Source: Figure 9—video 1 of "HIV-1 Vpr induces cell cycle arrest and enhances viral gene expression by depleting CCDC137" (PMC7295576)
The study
The authors look for host proteins targeted by Vpr and test whether one candidate, the nuclear protein CCDC137, affects the cell cycle and HIV-1 gene expression.

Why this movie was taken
It follows viral reporter expression in living primary human macrophages (donor #3), differentiated with GM-CSF. Cells were infected with a minimal, Vpr-lacking HIV-1 genome with Gag, Pol, Vif, Vpu and Env deleted or inactivated. GFP replaces Nef and is driven by the viral LTR, so green marks infected cells and reports HIV-1 gene expression. The same genome carries a U6-driven shRNA. Upper row: shRNA against luciferase (control, V1/shLuc). Lower row: shRNA against CCDC137 (V1/shCCDC137). Columns: transmitted light (left; caption says phase contrast, methods say DIC), GFP (centre), overlay (right). Imaging began 20 h after infection, one image every 30 min for 38 h. No clock or scale bar is visible in the first and last frames.

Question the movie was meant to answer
How does GFP signal in macrophages change over time with each virus, and do the two rows differ?

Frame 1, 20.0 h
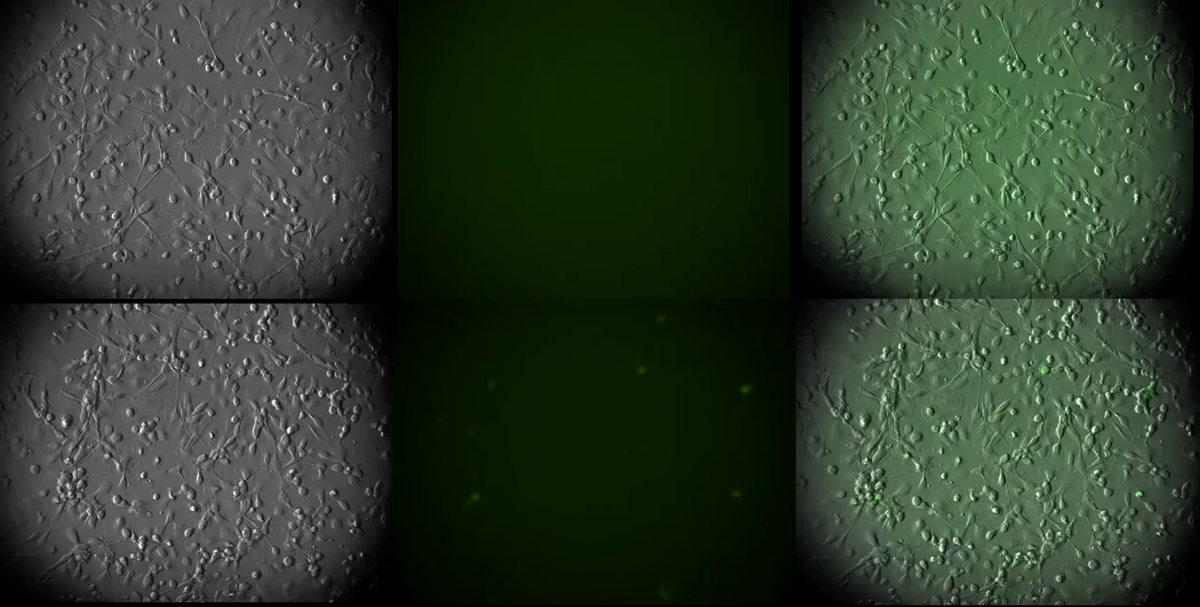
Primary human macrophages, which rarely divide, are hosting a stripped-down HIV-1 genome. In known HIV-1 biology, reverse transcriptase copies the viral RNA into DNA, slowly in macrophages because nucleotides are scarce; the DNA integrates, and host RNA polymerase II transcribes from the LTR, boosted by viral Tat. Here GFP in Nef's place reports that output. Without Gag, Pol and Env the virus cannot spread, so cells that light up later should be ones already infected that cross the detection threshold.

Vpr normally recruits a host ubiquitin ligase to destroy target proteins. With Vpr absent, the shRNA carried by the genome depletes CCDC137 instead, testing whether losing this one protein changes LTR expression. Knockdown must lag infection, since the shRNA needs viral DNA first and existing CCDC137 must then decay.

At 20 h, both cultures contain a similar mix of rounded and elongated, spindle-shaped adherent macrophages, with no obvious difference in health. In the shCCDC137 culture a handful of scattered cells already make faint GFP; the shLuc culture shows none clearly, though its higher background could hide weak expressers. Expression is therefore just beginning. The early difference could reflect CCDC137 loss, but unequal infection is equally possible from one frame.

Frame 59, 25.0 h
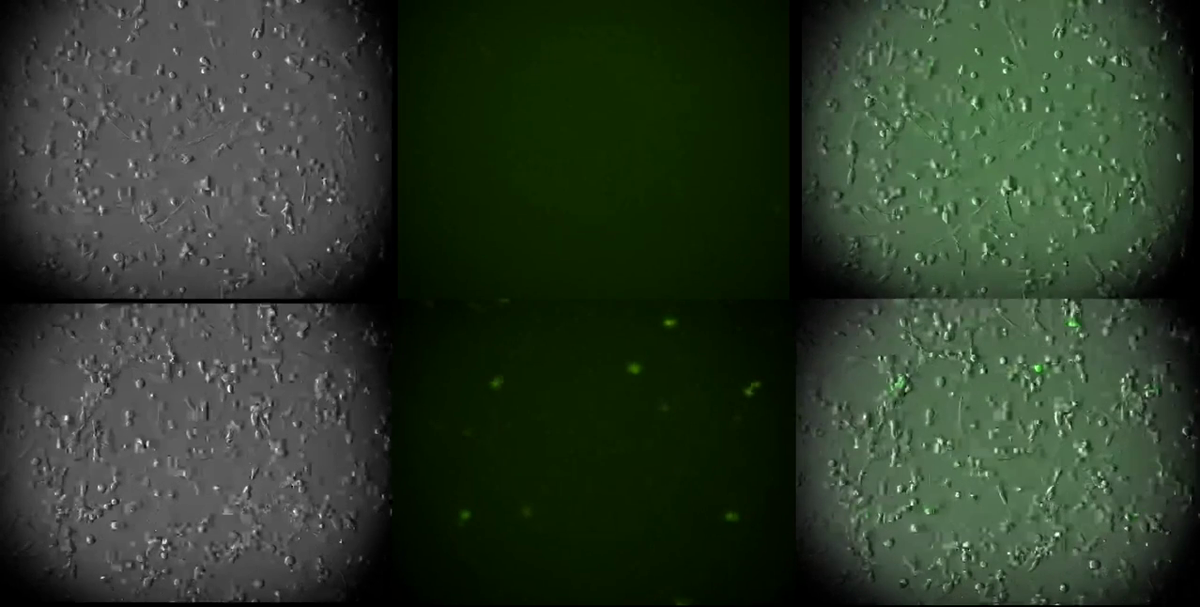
In the shCCDC137 culture, infected macrophages are building up GFP steadily: most of the scattered cells that were faint at 20 h are now distinctly brighter and have shifted only slightly. At least one further cell, low in the field, becomes detectable around 22.5 h. Because GFP is generally long-lived, its level adds up past LTR output, so gradual brightening shows that synthesis is outpacing loss, not necessarily that transcription is accelerating. Tat feedback probably helps sustain it. The late riser fits a cell infected earlier whose provirus became active more slowly.

The shLuc macrophages still show no clear expressers above their higher background. The gap between cultures has therefore widened, as expected if CCDC137 restrains LTR expression, but fewer infected control cells in this field would look the same.

Thin processes seem to fade in both cultures, but image smoothing increases too, so this is not reliable evidence of rounding or death.

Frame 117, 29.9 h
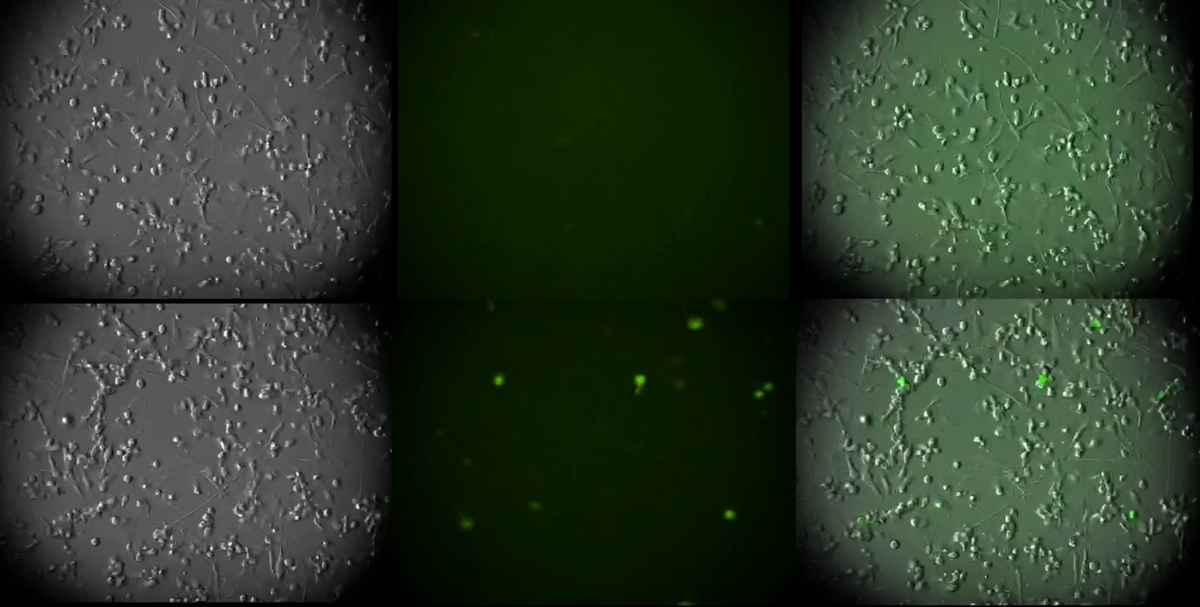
The first shLuc macrophages are probably now crossing the GFP detection threshold: a very faint cell near the edge of the field persists from about 27-28 h, and by 29.9 h others are barely visible near the top, at the centre and low in the field. If they are real expressers, the control virus is transcriptionally active too, but at least 7 h behind the first shCCDC137 cells and far dimmer. That fits CCDC137 restraining LTR output, though so few faint cells cannot separate weaker expression from lower infection.

In the shCCDC137 culture, the established expressers mostly keep brightening, so GFP synthesis still exceeds loss, while several faint cells appear beside and between them, consistent with staggered provirus activation. Not all cells follow: one low in the field becomes broader and dimmer after about 26 h, while its summed signal does not fall, so it has probably spread or left focus. Expressers creep within clusters, and neighbouring macrophages form chain-like groups, so the cells remain motile and adhesive. Thin processes are distinct again in both cultures, arguing against earlier lasting retraction.

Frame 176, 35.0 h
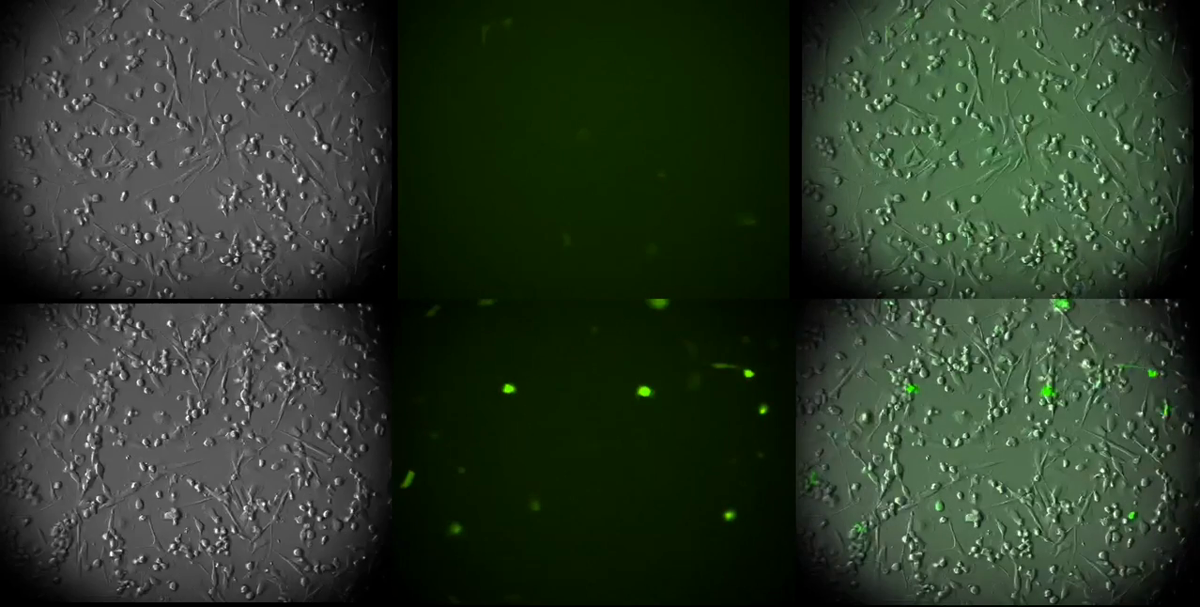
The shLuc virus is now clearly being expressed. About seven faint macrophages stand out by 35 h, including two elongated cells near the top that grow more distinct from about 31 h, which supports the tentative onset noted earlier. Its LTR is therefore active, and lack of infection alone cannot explain the weak control signal. Each control expresser remains much dimmer than the leading shCCDC137 cells, which points to lower or later output per cell, as expected if CCDC137 restrains expression.

In the shCCDC137 culture, the two central expressers still accumulate GFP, but two cells low in the field stay dim, so provirus output varies, perhaps with integration site or extent of knockdown. Expressing cells also remain motile: one is crawling out through the top and a neighbouring pair separates. A thin, dimmer GFP-filled cell, a separate body at 33.5 h, approaches one of that pair and lies beside it by 35 h. The bright spindle cell at the side probably crawled in, since it appears abruptly at the field edge.

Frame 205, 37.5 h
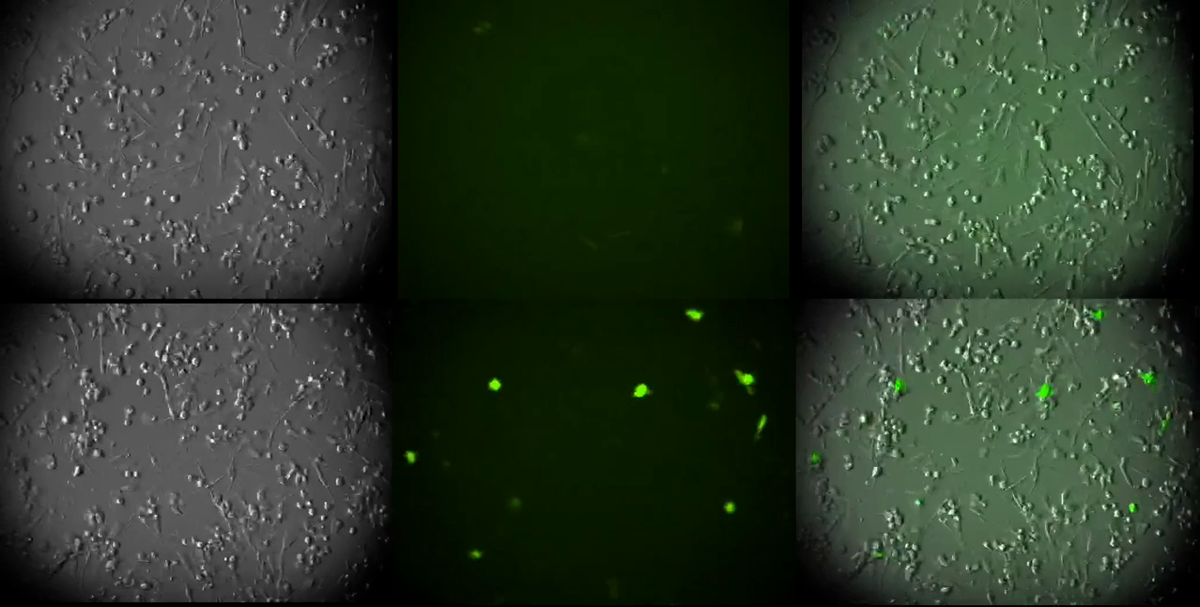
The infected shCCDC137 macrophages keep high GFP levels while actively crawling and reshaping, so strong LTR output is not visibly costing them their motility. The expresser at the upper edge moves fully into view by 37.5 h. The side-edge spindle cell shortens into a compact body, while another cell stretches out. The thin GFP-filled cell noted earlier shortens against its bright neighbour, and their outlines merge by about 36.6 h. This is probably contact and overlap of two cells; Env-driven fusion is unlikely because this genome lacks Env. One low cell spreads and dims, then becomes compact and brighter, so that brightening probably reflects shape or focus rather than a burst of synthesis.

The shLuc expressers change shape too but gain little GFP. The two near the top draw together into one compact mass, and two low in the field thin into strands. Their low output therefore looks sustained so far. GM-CSF-differentiated macrophages are known to be non-proliferating (PMC4991798), so the difference probably does not depend on the cell-cycle arrest Vpr causes in cycling cells.

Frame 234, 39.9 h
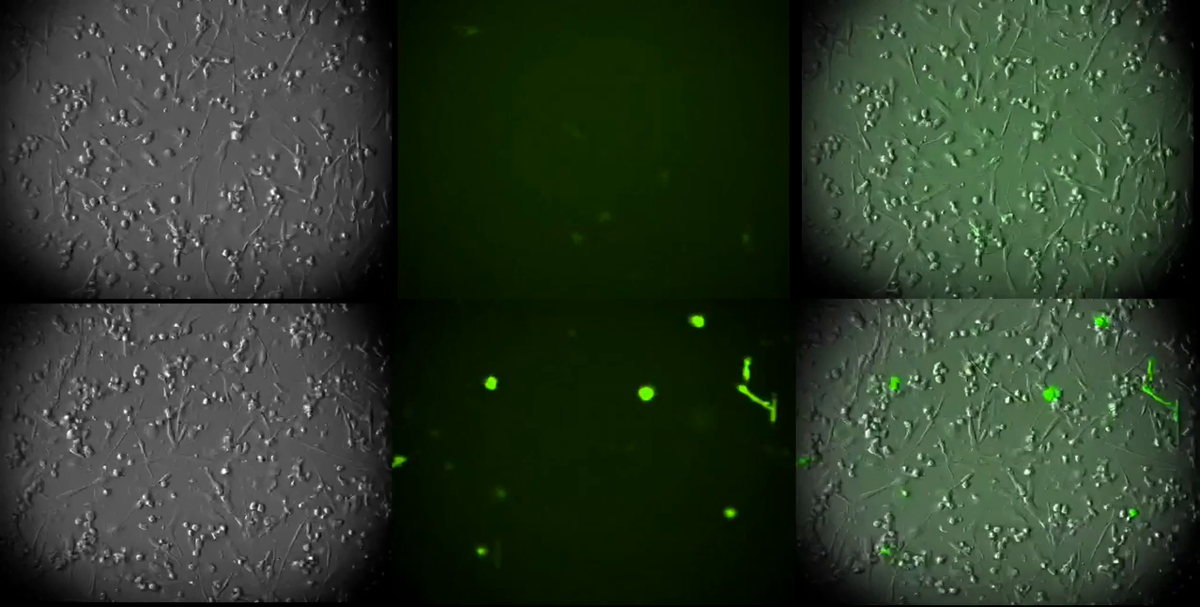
The infected shCCDC137 macrophages are remodelling quickly while GFP still builds up in them. At the side of the field, a compact expresser unfolds from about 38.7 h and by 39.5 h forms a chain with the spindle cell below it. By 39.9 h an upper piece has nearly parted from a slanted one that now touches the spindle cell. This is probably two overlapping macrophages crawling apart, which favours the earlier overlap reading over fusion; one cell stretching and thinning is also possible, and division is unlikely in this cell type.

The central expresser pushes out a short process at 38.3 h and withdraws it soon after, and it and the upper cell become round. Rounding concentrates the signal, but the light summed over the central cell also rises by about a third, so new GFP is probably still being made. Another expresser is crawling out at the opposite edge.

In the shLuc culture about six cells are discernible. Two low ones contract from thin strands into compact bodies, yet each still gives only about a twentieth of the central shCCDC137 cell's signal, so the difference in reporter persists.

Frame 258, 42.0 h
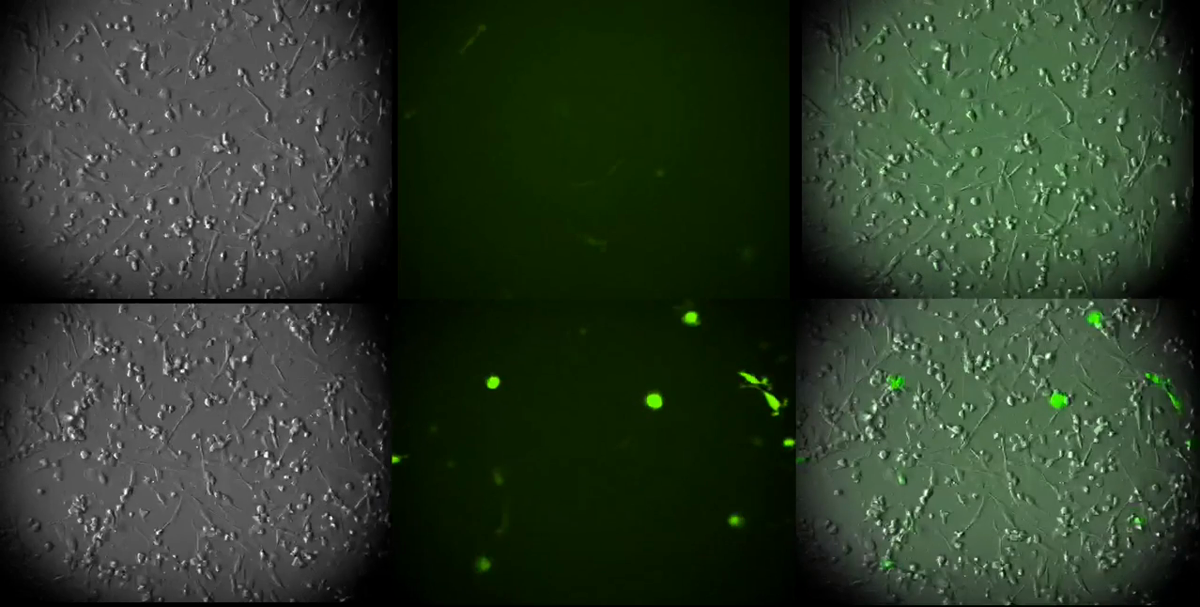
The bright shCCDC137 chain comes apart into three macrophages, which supports the overlap reading and makes a single stretching cell less likely. The spindle cell separates by 40.6 h, shortens and crawls to the field edge by 42.0 h. The other two first draw into thicker bodies; at 41.5 h the signal between them drops to about a twentieth of their brightness, and by 42.0 h they lie end to end with tapered tips and only a faint process between them. Such rapid extension and retraction probably reflects actin-driven protrusion and changing adhesion. Each stays strongly GFP-positive, so high output persists in separate cells. The central expresser stays round and bright, while two low cells look softer and somewhat dimmer, probably through spreading or focus rather than GFP loss in two hours.

In the shLuc culture, the mass near the top draws out from about 41 h into a thin strand with a bead at one end, probably the two cells that met there earlier, now strung end to end. A central one also appears elongated. They look like living, motile cells, but their GFP stays very faint. Thinning could dilute the signal, yet compact control cells are dim too, so shape alone does not explain the gap.

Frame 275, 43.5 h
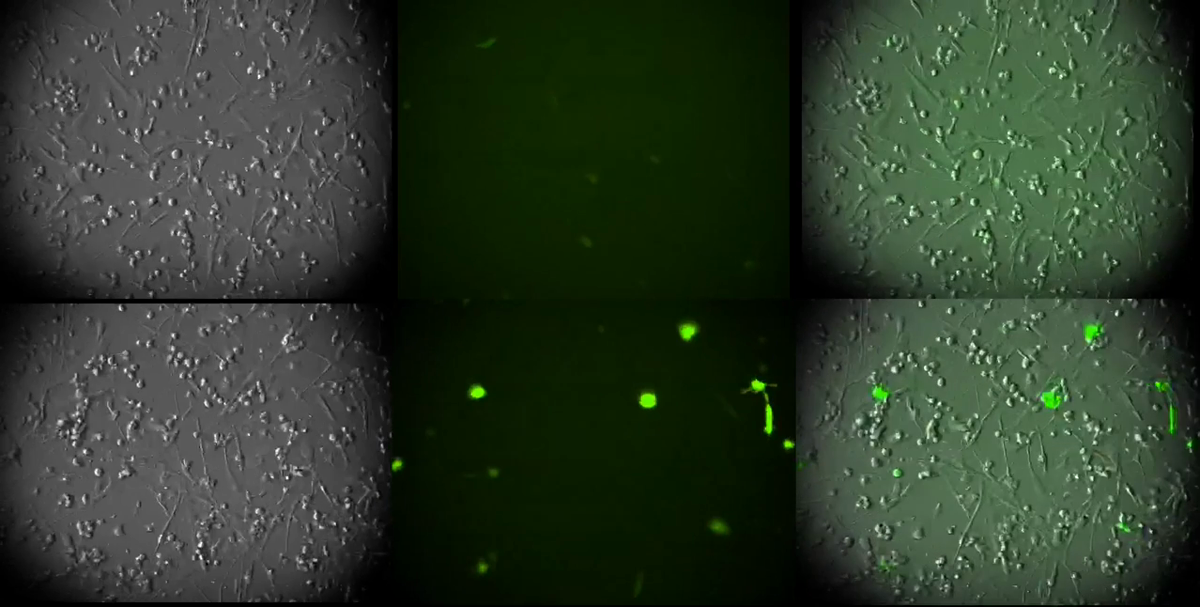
The brightest shCCDC137 macrophages hold or slightly raise their GFP while changing shape within half-hour steps, so LTR output is probably steady and protrusion and adhesion are what vary. In the side pair, the upper cell is stretched at 42.5 h, then pulls into a compact body with fine processes on opposite sides by 43.5 h. Its partner goes from branched to a straight rod. A thin GFP-filled strand, much dimmer than either body, joins them again from 43.0 h, probably a process of one cell touching the other.

The low cell near that side spreads and dims by 42.5 h and stays so, probably through flattening or focus rather than GFP breakdown. A faint elongated cell appears at the lower edge from 42.9 h, either newly detectable or crawling in.

In the shLuc culture, the strand near the top parts into two short pieces at 42.5 h, then closes into one compact mass at 43.0 h, as expected of two cells meeting. Piled up like this they give the brightest control signal yet, but even together only about a tenth of one central shCCDC137 cell. Thinning therefore does not explain their weak reporter.

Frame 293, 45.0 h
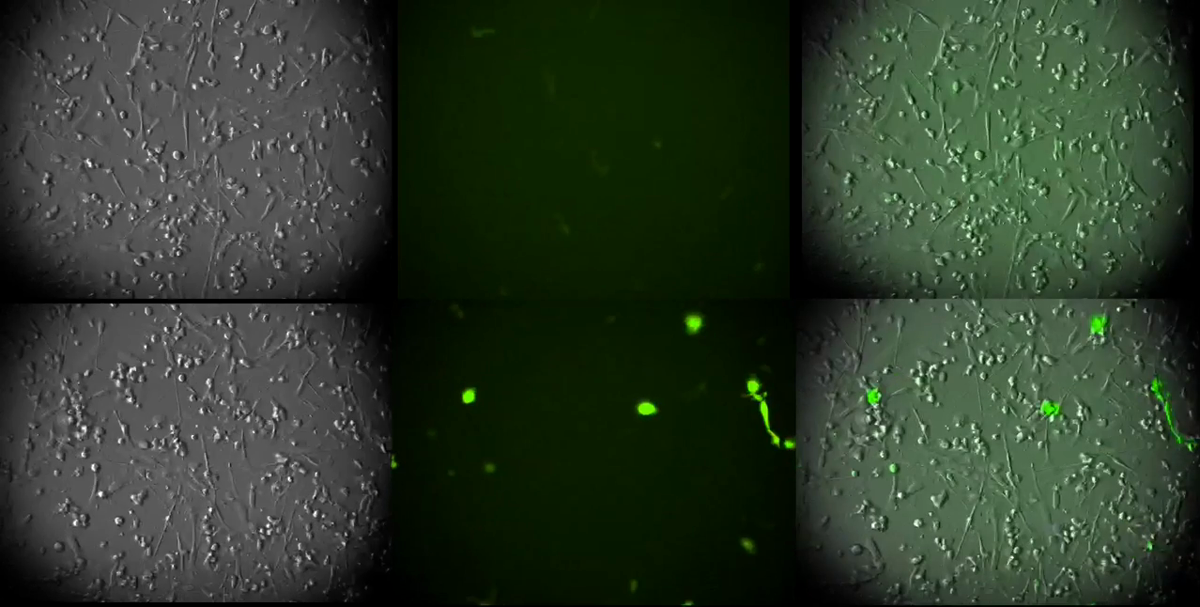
The infected shCCDC137 macrophages are extending processes and making new contacts faster than their GFP content changes. The rod-shaped cell in the side chain narrows, pushes a thin GFP-filled tail downward between 44.0 and 44.5 h, and by 45.0 h reaches, and may touch, the cell at the field edge. Meanwhile the upper cell draws in its side processes and rounds. Such half-hour remodelling is probably actin-driven protrusion and retraction. In other work, Nef promotes tunnelling nanotubes between macrophages (PMC7350586), but GFP replaces Nef here, so this is more likely ordinary exploration and adhesion. The strand between rod and upper cell persists but stays thin, which still suits two touching cells.

The central expresser goes from round to oval but stays bright, while two dimmer cells, at the side and lower edges, probably crawl out of view. Fewer dim cells therefore need not mean lost expression.

The shLuc expressers show no clear GFP gain. The mass near the top stretches and loses peak brightness, but its summed signal holds, so this is a change of shape rather than lost GFP, and the gap in reporter output persists.

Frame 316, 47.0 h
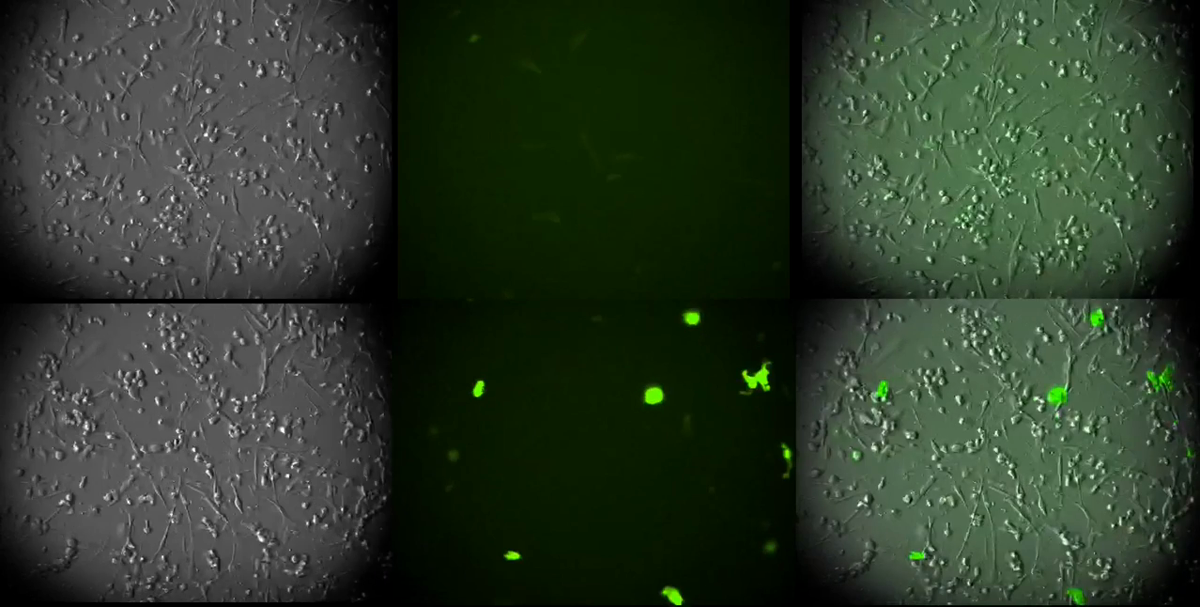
The shCCDC137 macrophages keep breaking and making contacts, and bright expressers are appearing at the field border. The rod-shaped cell pulls back the tail it had sent toward the edge cell, so that contact was brief, and the edge cell then extends its own tail by 47.0 h. At 45.5 h a narrow dark gap lies between the rod and the rounded upper cell, good evidence that they are two cells. The rod then draws up against the upper cell, forming a T shape at 46.0 h, then a compact mass, then a many-lobed body. This is probably two adhering macrophages overlapping and protruding together; fusion cannot be excluded, though the genome still lacks Env.

At the lower edge, one expresser appears by 45.7 h, moves inward, rounds and then flattens. It emerges where a low cell slipped past the edge about an hour earlier, so it is probably that cell returning in a more compact, brighter form. A second bright one enters farther along the same edge by 46-47 h. That one probably built up GFP out of view, so high LTR output is not confined to the original few cells. The dim low cell crawls sideways without brightening, so output still varies.

About nine shLuc expressers can now be made out, all faint and mostly elongated, although macrophages there are motile and gather into clusters.

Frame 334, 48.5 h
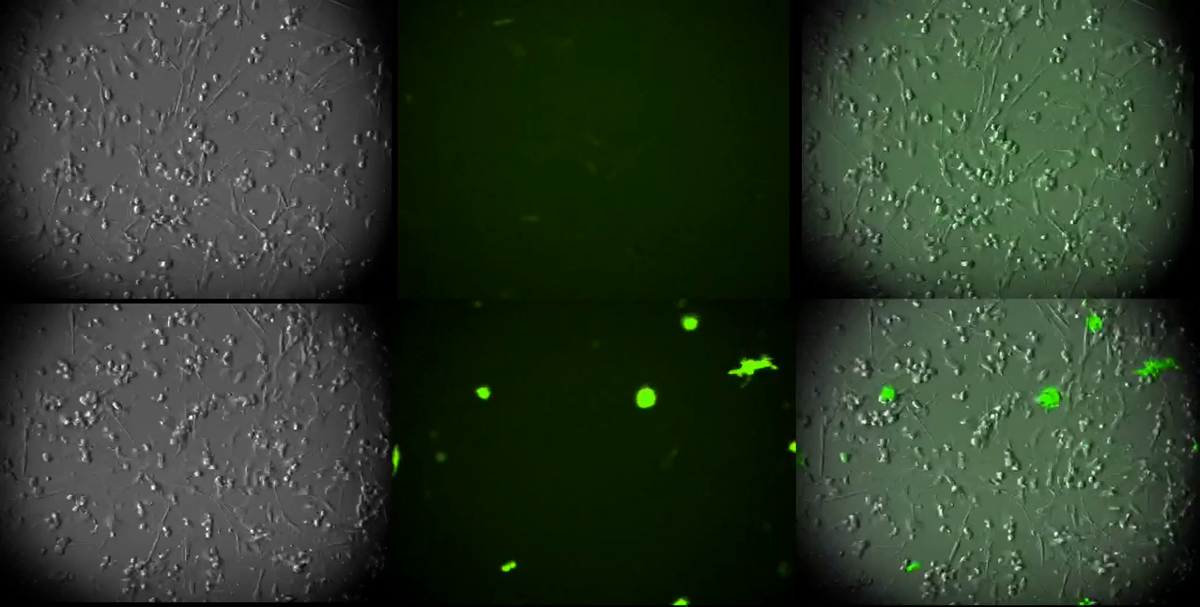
The infected shCCDC137 macrophages keep crawling while the total reporter per cell looks stable, so motility now changes the picture more than LTR output does. The many-lobed body draws out into two lobes joined by a narrow waist at 47.5-48.0 h, then becomes one ragged, stretched mass with fine processes by 48.5 h. The lobes move together and do not part in this interval, so the two cells are either closely adherent or, less likely, have fused; actin-driven protrusion probably drives the reshaping.

The expresser at the lower edge elongates and has nearly left by 48.5 h, the one at the side edge mostly leaves by 47.5 h, and a bright cell enters at the opposite side from 48.0 h. Counting cells in view therefore tracks migration as well as expression. The central and upper expressers stay round and uniformly bright; detector saturation could hide further GFP accumulation.

The shLuc expressers stay faint and elongated, including one near the top, so their low output persists.

